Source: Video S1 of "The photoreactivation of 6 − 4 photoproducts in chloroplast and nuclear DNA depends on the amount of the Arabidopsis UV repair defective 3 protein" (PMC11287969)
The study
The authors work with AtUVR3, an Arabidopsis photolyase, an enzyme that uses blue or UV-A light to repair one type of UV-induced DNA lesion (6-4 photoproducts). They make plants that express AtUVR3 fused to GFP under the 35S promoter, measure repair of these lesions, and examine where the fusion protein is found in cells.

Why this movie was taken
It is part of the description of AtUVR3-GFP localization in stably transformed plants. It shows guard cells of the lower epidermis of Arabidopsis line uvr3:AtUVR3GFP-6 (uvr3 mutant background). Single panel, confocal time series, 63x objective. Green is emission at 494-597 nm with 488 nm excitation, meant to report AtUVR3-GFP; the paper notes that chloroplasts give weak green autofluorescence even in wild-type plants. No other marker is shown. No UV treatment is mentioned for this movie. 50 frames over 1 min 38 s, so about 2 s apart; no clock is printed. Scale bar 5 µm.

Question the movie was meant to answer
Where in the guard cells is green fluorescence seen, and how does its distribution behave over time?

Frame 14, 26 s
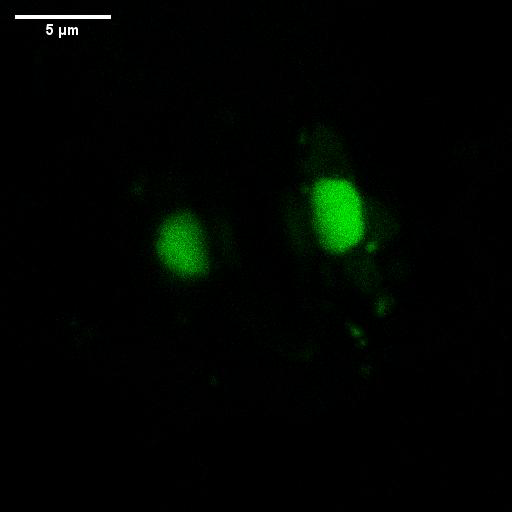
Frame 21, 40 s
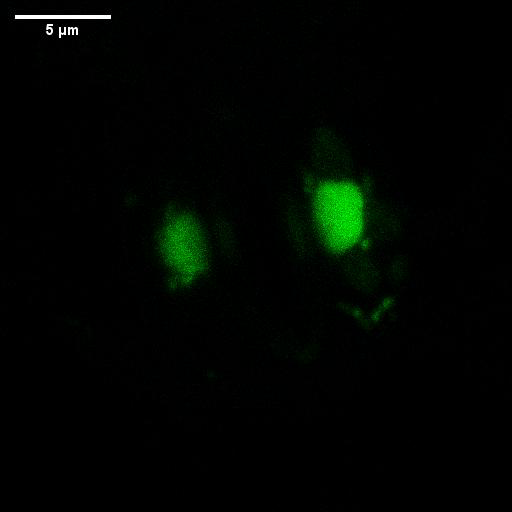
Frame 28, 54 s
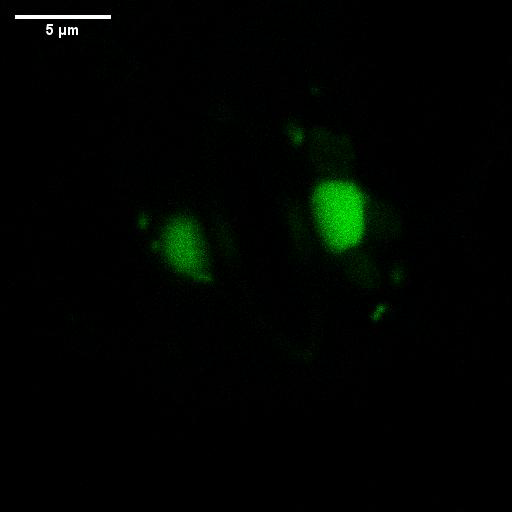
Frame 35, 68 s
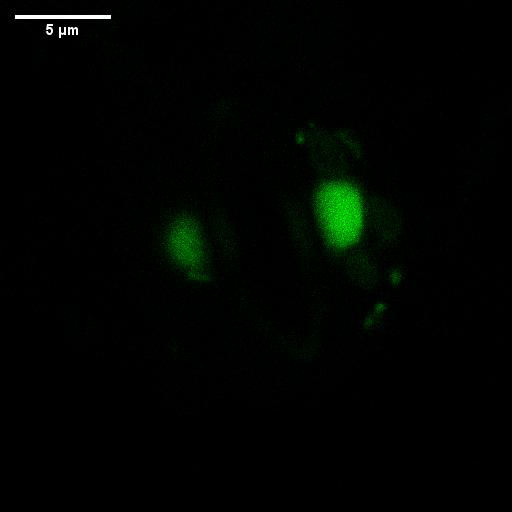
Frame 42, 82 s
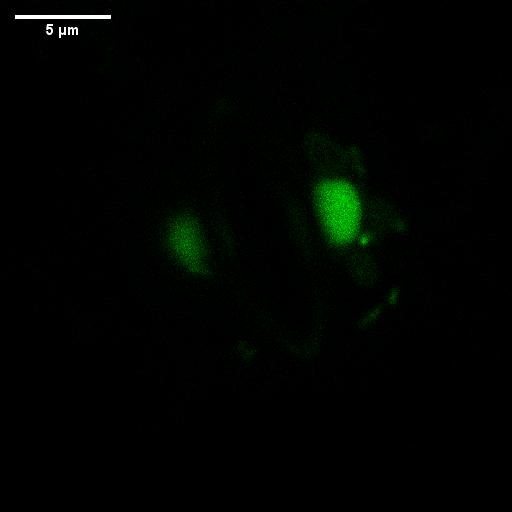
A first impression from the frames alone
Mobile extranuclear signal includes rods, so some bodies may be mitochondria carrying the photolyase fusion. Seen: narrow rods up to about 1.7 µm long, sometimes beaded, at 36-46 s and again through about 86 s. They are sharper and brighter than the broad probable chloroplasts and rearrange within seconds. Established: plant mitochondria are often short, mobile rods, and earlier work (cited in my summary) placed AtUVR3 in mitochondria and chloroplasts as well as nuclei. Inference: a fraction of AtUVR3-GFP may be in or on mitochondria, where it could repair 6-4 photoproducts in organellar DNA. Autofluorescent bodies or other organelles are not excluded, because there is one channel and no GFP-free control.

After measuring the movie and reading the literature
Moving green rods are probably mitochondria, already reported
Small moving green rods beside one guard-cell nucleus are real and are probably mitochondria carrying some of the DNA-repair enzyme, as the source paper already concludes from a mitochondrial dye used mainly on neighbouring epidermal cells.

The missing test comes first: nobody stained the bodies in this movie, or in this line, with a mitochondrial marker, so their identity here is inferred from the paper's other images.

What is seen is one of two guard cells in one movie. Beyond the dim lobe that is probably a chloroplast, on the side away from the pore, lies a narrow green body. It is clearly elongated in 18 of 33 frames, whereas five compact dots measured the same way never are. In the other 15 frames it falls short of that mark, often because its beads separate, so it may be one beaded rod or several bodies end to end. It is 1.0-1.5 um long at half maximum when elongated, and usually 1.4-1.8 um at a quarter of peak. A V of two arms at 36-42 s becomes one rod by 46 s. Small bodies move while the nucleus hardly does.

Two of my earlier numbers were wrong. The rod is 2.9-4.7 times the lobe mean up to 74 s, not five to eight; it then drops below the lobe by the last frame. That drop is mostly movement or focus: the rod loses 76% while the lobe loses 9%.

The paper already draws the same conclusion. It cites this movie for constantly moving structures in guard-cell cytoplasm and again for mitochondrial localisation. Figure S6 shows small green bodies in a guard-cell pair of this line, none in wild type. Figure S9 shows them in pavement cells of three of three lines and not in wild type at the same settings. These argue against autofluorescence. In Figure 3C, from another line and chiefly a pavement cell, about four of five green groups overlap MitoTracker by eye; one does not clearly, and the tobacco panel also has unmatched bodies. Mitochondria are therefore the best reading, at about 0.85, but not every green body need be one: peroxisomes move at similar speeds.

Untested are entry into the mitochondrial matrix, and repair of mitochondrial DNA, for which the paper says direct evidence was lacking. The nearest paper I opened is the source itself; an opened review also lists nuclei, chloroplasts and mitochondria for this enzyme. What remains as new is a handful of lengths and speeds from one cell. I score it low: a correct reading of a published result.

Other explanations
Other organelles or overexpression aggregates (peroxisomes, Golgi): about 0.08; motion cannot separate them, since epidermal peroxisomes (1.44 um/s) and mitochondria (1.24 um/s) overlap (PMC13012880), and no marker was used on these bodies. Stromules or plastid-linked structures: about 0.04; rods look separate from lobes, but one stays near a lobe and stromules were not tested. Autofluorescence: about 0.02; WT panels lack the bodies. Chlorophyll-bearing plastids: about 0.01; too narrow, and comparable 512 nm bodies in Fig. 3E have no 654 nm partner.

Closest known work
PMC11287969 (source, opened): same line, movie and conclusion, with MitoTracker and WT controls; left over are only my length, beading and speed numbers for one cell. PMC7694213 (opened): review stating that Arabidopsis 6-4 photolyase is in nuclei, chloroplasts and mitochondria, citing Banas et al. 2018 (not opened; N. benthamiana transient per the source). PMC11060675 (opened): rice CPD photolyase in nucleus, mitochondria, chloroplasts; different enzyme. PMC13012880 (opened): organelle speeds in epidermis; no photolyase. PMC2424051 (opened passages): YFP-tagged mitochondria in Arabidopsis; no photolyase.

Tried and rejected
Rejected as causes: drift, saturation, spliced frames, background noise. My first chloroplast box missed the lobe, my second ran over its edge and inflated the ratio to 5-8; the third, inside the lobe, gives 2.9-4.7. It may still include nuclear glow. 'Bleaching explains the late fading' is rejected. Colocalisation could only be judged by eye from a small figure; the file was not available to scripts. Fast dots were not tracked individually.

